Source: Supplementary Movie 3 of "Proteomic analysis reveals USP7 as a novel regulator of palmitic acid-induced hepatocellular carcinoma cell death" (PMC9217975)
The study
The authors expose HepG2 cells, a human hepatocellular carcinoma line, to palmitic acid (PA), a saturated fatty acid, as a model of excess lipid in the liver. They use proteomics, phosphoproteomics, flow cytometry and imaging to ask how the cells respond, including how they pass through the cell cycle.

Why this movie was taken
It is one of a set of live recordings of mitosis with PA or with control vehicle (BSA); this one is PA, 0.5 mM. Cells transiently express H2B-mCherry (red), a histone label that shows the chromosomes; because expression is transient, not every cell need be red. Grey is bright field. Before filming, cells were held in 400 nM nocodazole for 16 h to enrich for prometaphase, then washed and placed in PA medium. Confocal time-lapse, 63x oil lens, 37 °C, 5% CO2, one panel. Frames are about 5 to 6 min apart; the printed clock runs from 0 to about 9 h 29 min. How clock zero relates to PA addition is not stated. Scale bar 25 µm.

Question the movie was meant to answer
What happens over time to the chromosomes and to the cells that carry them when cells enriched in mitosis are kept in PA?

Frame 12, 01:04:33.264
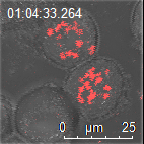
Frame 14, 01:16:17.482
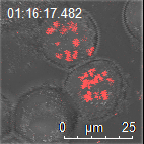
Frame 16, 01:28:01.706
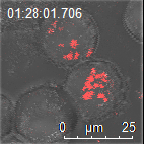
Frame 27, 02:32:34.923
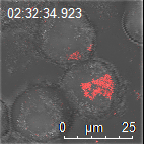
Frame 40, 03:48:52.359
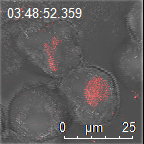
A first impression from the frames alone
Scattered mitotic chromosomes coalesce quickly into one body with no plate or anaphase, suggesting undivided exit that starts with chromosome clustering. Seen: the neighbour's separate clumps (frames 23-25) are one mass about 12 µm across by frame 27, so they merged within about 12 min after more than 2 h of joining and parting without net gathering. The gaps fill and the body rounds to a smooth oval that lasts for hours. The upper cell's clumps near the neighbour merge by about frame 23. No matched sister sets or completed furrow follow. Known: in ordinary mitotic exit, chromosomes switch from individualised to clustered before the envelope forms, partly through surface proteins such as Ki-67, and spindle-poisoned cells can slip. Inference: the sudden switch could mark the fall in Cdk1 activity, and clustering without a spindle would give one nucleus instead of many micronuclei. One optical plane, pre-death chromatin clumping and two cells limit this.

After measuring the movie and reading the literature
One cell's scattered chromosomes gather without visible division
In one of three liver cancer cells that never lined up their chromosomes in palmitic acid, the loose chromosomes pulled together into one smooth mass within about half an hour with no visible splitting in two, perhaps because the cell gave up on dividing, which was not tested directly.

First, what is missing. Leaving mitosis without dividing needs a z-stack, a cyclin B1 or envelope marker, DNA content and a BSA washout begun at the same stage. None exists in these files, so the interpretation stays open.

What is seen is narrower: in 1 of 2 labelled cells here, and 1 of 3 PA cells across the movies that never aligned, scattered chromosomes become one filled mass. In frames 24-25 they are open clumps; by 28-29 they are one body. Solidity rises from 0.61 to 0.88 and contrast inside the hull halves; a fixed threshold agrees. The three-frame change from frame 25 is the largest up to frame 54. The main step takes about 18 min and the whole about 30. The field shifted sideways nearby, but a registered unlabelled cell shows no sign of refocus. In-plane red rose 21%, however, so some chromatin entered the plane.

The first reading needs correcting. Chromosomes had drawn in over frames 8-20 and re-opened. The upper cell did not merge by frame 23: its chromatin was fading from the plane, separate pieces reappear, and a bar forms at 35-37 as the outline indents, then opens again. A small extra body near the lower mass at frames 30-31 means 'one body' may be incomplete.

Exit without division is the leading explanation, at about one half. No sister sets or completed furrow are seen in this plane, although Movie 2, at the same interval, shows anaphase plainly. At a relative threshold the mass grows from 63 to 84 µm2 between frames 35 and 46, unlike dying chromatin. But at a fixed threshold it only fades, and only one of two BSA daughter pairs swells clearly, so this is weak. The cell seems to lose roundness after the joining, by eye only. A tilted plate with vertical or failed anaphase is the main rival; pre-death clumping is next.

Repeats speak against a general rule. Movie 4's cell keeps 3-6 bodies; both labelled mitotic cells in Movie 2 separate into two sets; the BSA movie starts too late to compare. Nothing here can be credited to PA.

The paper's legend calls this movie condensation and fragmentation after failed mitosis and does not describe the coalescence; Fig. 5 uses other movies. Fixed-cell Fig. 4F was not opened. Clustering at exit, including Cdk1-inhibitor exit from prometaphase, is reviewed in PMC8786303. What remains new is one unmarked example.

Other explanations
(1) Late congression to a tilted or end-on plate, with vertical or failed anaphase out of plane: about 0.25. For: nocodazole was washed out; frames 18-24 look like an open ring; earlier hull shrinkage; red rises at 25-27; mass elongated (major 12.2, minor 7.7 µm at frame 28). Against: no single-step loss of half the signal follows and no daughter is seen to emerge; the mass fills and rounds.
(2) Pre-death chromatin clumping: about 0.15. For: the authors label this movie chromatinolysis; the upper cell becomes lobed; signal fades steadily. Against: no shrinkage to dense balls or fragmentation of the lower mass, and its cell stays intact to 9.5 h. No caspase or AIF marker.
(3) Chromosomes or cell moving into the plane: about 0.09 as the full cause, likely as a contributor. For: +21% red. Against: registered neighbour is stable; hull shrinks while gaps fill.
(4) Bleaching or display scaling alone: about 0.01. Against: fading breaks masks up, whereas here the mask fills at both thresholds.

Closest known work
Nearest opened: PMC8786303 (passages), Ki-67 review. Chromosomes cluster at mitotic exit, and flavopiridol (Cdk1 inhibitor) induces clustering from prometaphase. Same sequence; there it is drug-forced and marked, here spontaneous and unmarked. 
PMC7098889 (opened in passages): H2B-GFP tracking of HeLa cells in nocodazole, slippage versus death, end of mitosis scored by decondensation. Same class of event; other cells, drug left in; clustering kinetics not seen in the passages. 
PMC7666080 (attempted, not available): primary Ki-67 clustering paper, known only through the review. 
PMC6274067 (listing only): slippage giving undivided tetraploid cells. PMC11835388 (listing only): nuclear reassembly around a single chromosome mass through BAF. 
A BAF paper recalled from memory could not be found or opened. One search on palmitate with slippage or polyploidy found nothing on point. 
Left as new: one unmarked instance in PA-treated HepG2 after washout.

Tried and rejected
Fixed threshold 60 supports coalescence but loses the late mass as it bleaches and shows no swelling, so swelling is weak evidence. The correlation dip at frames 25-30 looked like a refocus, but was mostly a sideways shift. Upper-cell merging by frame 23 rejected: chromatin was fading from the plane. Movie 4 rejected as a repeat: solidity never rises. No repeated frames: differences 5.6-14. Swelling in BSA daughters as a clean benchmark: holds in 1 of 2 pairs.

